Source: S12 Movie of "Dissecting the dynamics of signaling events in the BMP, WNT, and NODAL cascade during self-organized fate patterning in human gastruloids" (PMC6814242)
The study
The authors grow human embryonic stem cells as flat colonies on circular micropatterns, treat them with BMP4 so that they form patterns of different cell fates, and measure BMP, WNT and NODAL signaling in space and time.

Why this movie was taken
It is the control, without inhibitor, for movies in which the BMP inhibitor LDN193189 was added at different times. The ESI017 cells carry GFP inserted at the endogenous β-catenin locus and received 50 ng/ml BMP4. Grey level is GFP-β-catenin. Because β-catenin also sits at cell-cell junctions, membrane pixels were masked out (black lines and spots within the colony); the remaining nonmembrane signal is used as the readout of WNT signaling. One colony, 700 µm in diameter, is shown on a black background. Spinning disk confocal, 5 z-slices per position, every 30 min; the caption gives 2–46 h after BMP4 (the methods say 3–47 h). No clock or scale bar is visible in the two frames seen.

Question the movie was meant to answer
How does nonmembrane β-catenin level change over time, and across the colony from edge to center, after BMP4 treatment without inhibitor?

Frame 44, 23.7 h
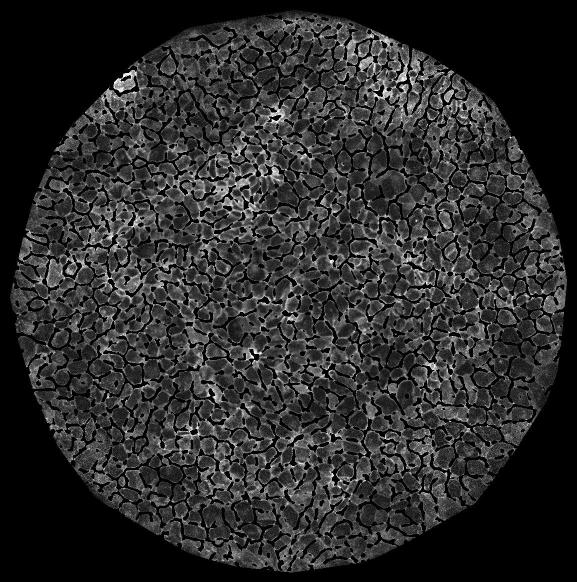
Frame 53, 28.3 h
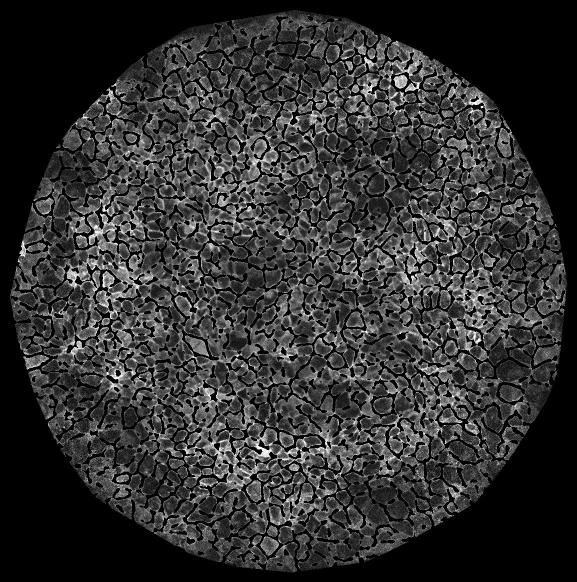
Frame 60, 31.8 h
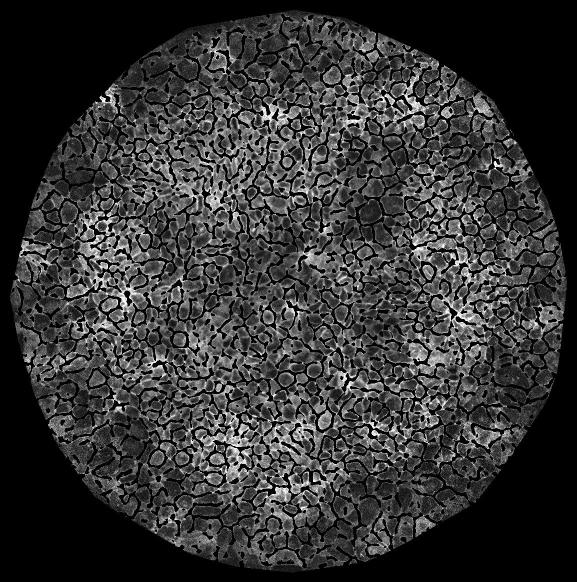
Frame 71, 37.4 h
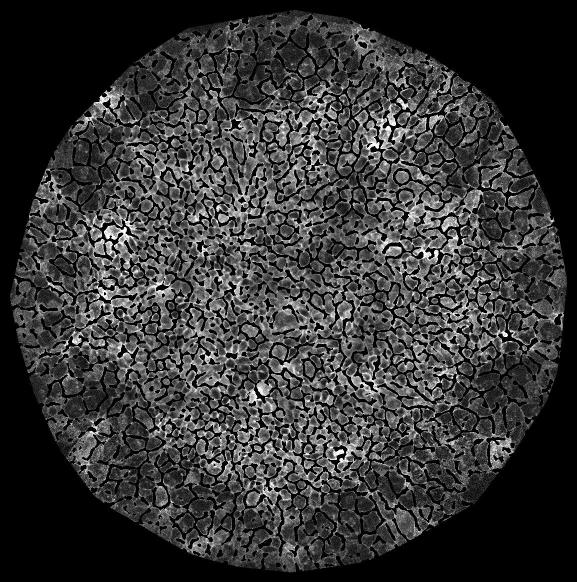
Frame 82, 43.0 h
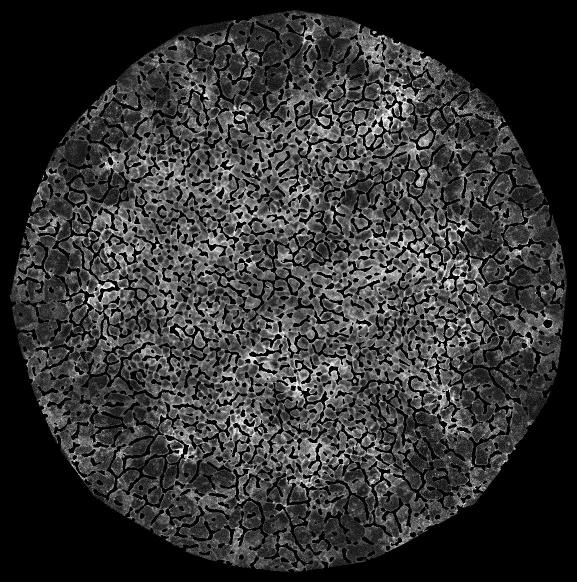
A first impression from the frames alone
A healed hole leaves a low-β-catenin patch that stretches radially while it moves toward the center. Seen: after the hole seals by about 20 h, broad dim cells occupy the site. Their group shifts inward and becomes a narrow dim strip pointing at the center, clear to about 41 h and fading by 43–46 h, while tissue on both sides brightens. Inference: uniform inward compaction would shrink the patch equally in all directions. A radial strip implies circumferential shortening with relative radial lengthening, a convergent-extension-like strain, or selective brightening of the patch's flanks. The patch also suggests that repair history or cell thickness can lower WNT response for about a day. Ordinary explanation: the cells are thin and dilute the signal, and the patch is simply advected by the converging sheet.

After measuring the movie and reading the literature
Dim patch near a closed hole, mostly reshaped by brightening
In one stem-cell colony, a dim patch of cells on the inner side of a gap that had just closed drifted inward and came to look like a narrow radial strip, mostly because its borders brightened rather than because the tissue stretched unusually.

Stated first: the cause of the dimness cannot be tested here. The movie has one channel, with no volume, nuclear or target-gene readout, and the result rests on one patch in one colony.

The patch is real. From 23.7 h to about 41 h the upper right of the colony holds a region at 0.70-0.81 of the level at the same radius. It rises more slowly than its neighbours rather than losing signal, and the deficit is strongest far from masked junctions. Its outline moves inward and changes from round to a radial strip, at three different thresholds.

It is not the healed hole itself. Followed backward, none of the sampled points lies in the main hole at frames 33-35; the median distance is 30-45 px, about 40-55 µm, on the colony-center side. Rim cells do join it: 57 of 96 rim points, from the lower half of the rim, end dim, while 39 of 96 from the upper half end neutral or bright. Closing a gap is therefore not sufficient. In S11, a persistent dim patch has no points within 15 px of a hole (median about 90 px), so closure is not necessary there; yet both rims of that movie's hole are mildly dim, which leaves a weak link possible.

The strip shape is mostly a change in brightness. The cells outlined at frame 56 reach an aspect ratio of only 1.2-1.4, while the dim outline reaches 2.7-3.9 at frame 76. The share of those cells still dim falls from 1.00 to 0.34, and the inner end of the strip covers other tissue. The tissue does shorten tangentially (0.85) while holding its radial length (0.99). That ratio is matched or exceeded in 5 of 23 rotated regions of the same colony. Against this reading, its radial stretch is equalled in only 1 of 23, and a coarser measurement found a radially aligned disc near the top of its controls. Modest elongation thus contributes; a special convergent-extension event is not needed. The first reader named flank brightening and advection as alternatives, and these fare best.

Thin, broad cells remain a plausible reason for the low signal: local density is about 0.8-0.9 of the ring, although density predicts brightness poorly, and the paper's measure is not DAPI-normalized.

The source paper reports the inward cell movement and inward WNT spread, and plots radial averages in which a patch vanishes. Other opened papers link adhesion or contractility to WNT response without this case. Interest is low.

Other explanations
1. Convergent-extension-like strain is the main cause of the strip: about 15%. For: tangential 0.85 with radial near 1, a check disc, high radial stretch (1 of 23). Against: 5 of 23 other regions match or exceed the ratio and the tracked group reaches only 1.2-1.4. Relative radial lengthening is seen; absolute lengthening is not (0.98-0.99 at f76-78; 1.04 at f80).
2. Repair history lowers the response: about 15%. For: 57 of 96 rim points end dim in the main movie; in S11, rim points of one interior hole are mildly dim at f56 (center side 0.84, n=32; other side 0.75, n=36), within a broadly dim half of that colony. Against: 39 of 96 main-movie rim points end neutral or bright, so closing a hole is not sufficient; S11's separate persistent patch has 0% of points within 15 px of any of its interior holes (median 89-92 px, minimum 25-28 from the nearest), so closing a hole is not necessary in that colony.
3. Flat cells dilute the signal with no WNT difference: about 50% as a contributor, compatible with the best account. For: large cells, local density proxy 0.76-0.91 of the ring. Against: density explains little of brightness in the ring (Spearman -0.23 to 0.42) and predicts 68-102 where the patch has 55-78. The density proxy (peaks between incomplete junction masks) is not a validated cell count.
4. Mask artefact: under 5%; mask fraction 0.10-0.13 against 0.10-0.125.
5. Stage drift or bleaching: under 5%; central shifts mostly 0-1 px after f40, neighbours brighten.

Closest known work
Nearest opened: PMC6814242 (source). Same cells and assay, same inward cell movement and inward WNT spread. Not there: a local dim patch, the hole, or strain. 
PMC12790719 (opened by keyword): RICTOR-deficient hESCs have weaker adhesion, less compact colonies and impaired BMP-induced WNT ligand expression. Supports a general link between cell contact and WNT; no micropattern hole, patch or live β-catenin there in the passages read. 
PMC13108843 (opened by keyword): in hiPSCs, high contractility suppresses β-catenin-dependent mesoderm induction and low contractility raises nuclear active β-catenin after CHIR. Mechanics can set the response; different trigger, no hole or patch in the passages read. 
PMC7728446 (not opened): micropatterned human gastruloid profiling and morphogenesis. 
Left as new: only a single-colony description of a cell-carried slow patch beside a closed gap. Seven searches were not exhaustive; checks returned no direct match.

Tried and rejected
Early PIV with a 9-px search was unreliable before f40 (median speed near 5 px/frame) and took a hole disc into bright tissue; redone with a wider search and rim points. First hole detector used too low a threshold (background about 28). My first draft said S14/S15 show patches of equal depth without holes, and that S11's patch lay far from holes; measured, the S14/S15 areas are shallower and were not tracked, and the nearest margin of S11's patch is 25-28 px from a hole, so both statements were narrowed. My first draft also called the patch's strain ordinary without noting its high radial stretch; the larger control set is now reported. Origin before f33 was only viewed, not tracked.

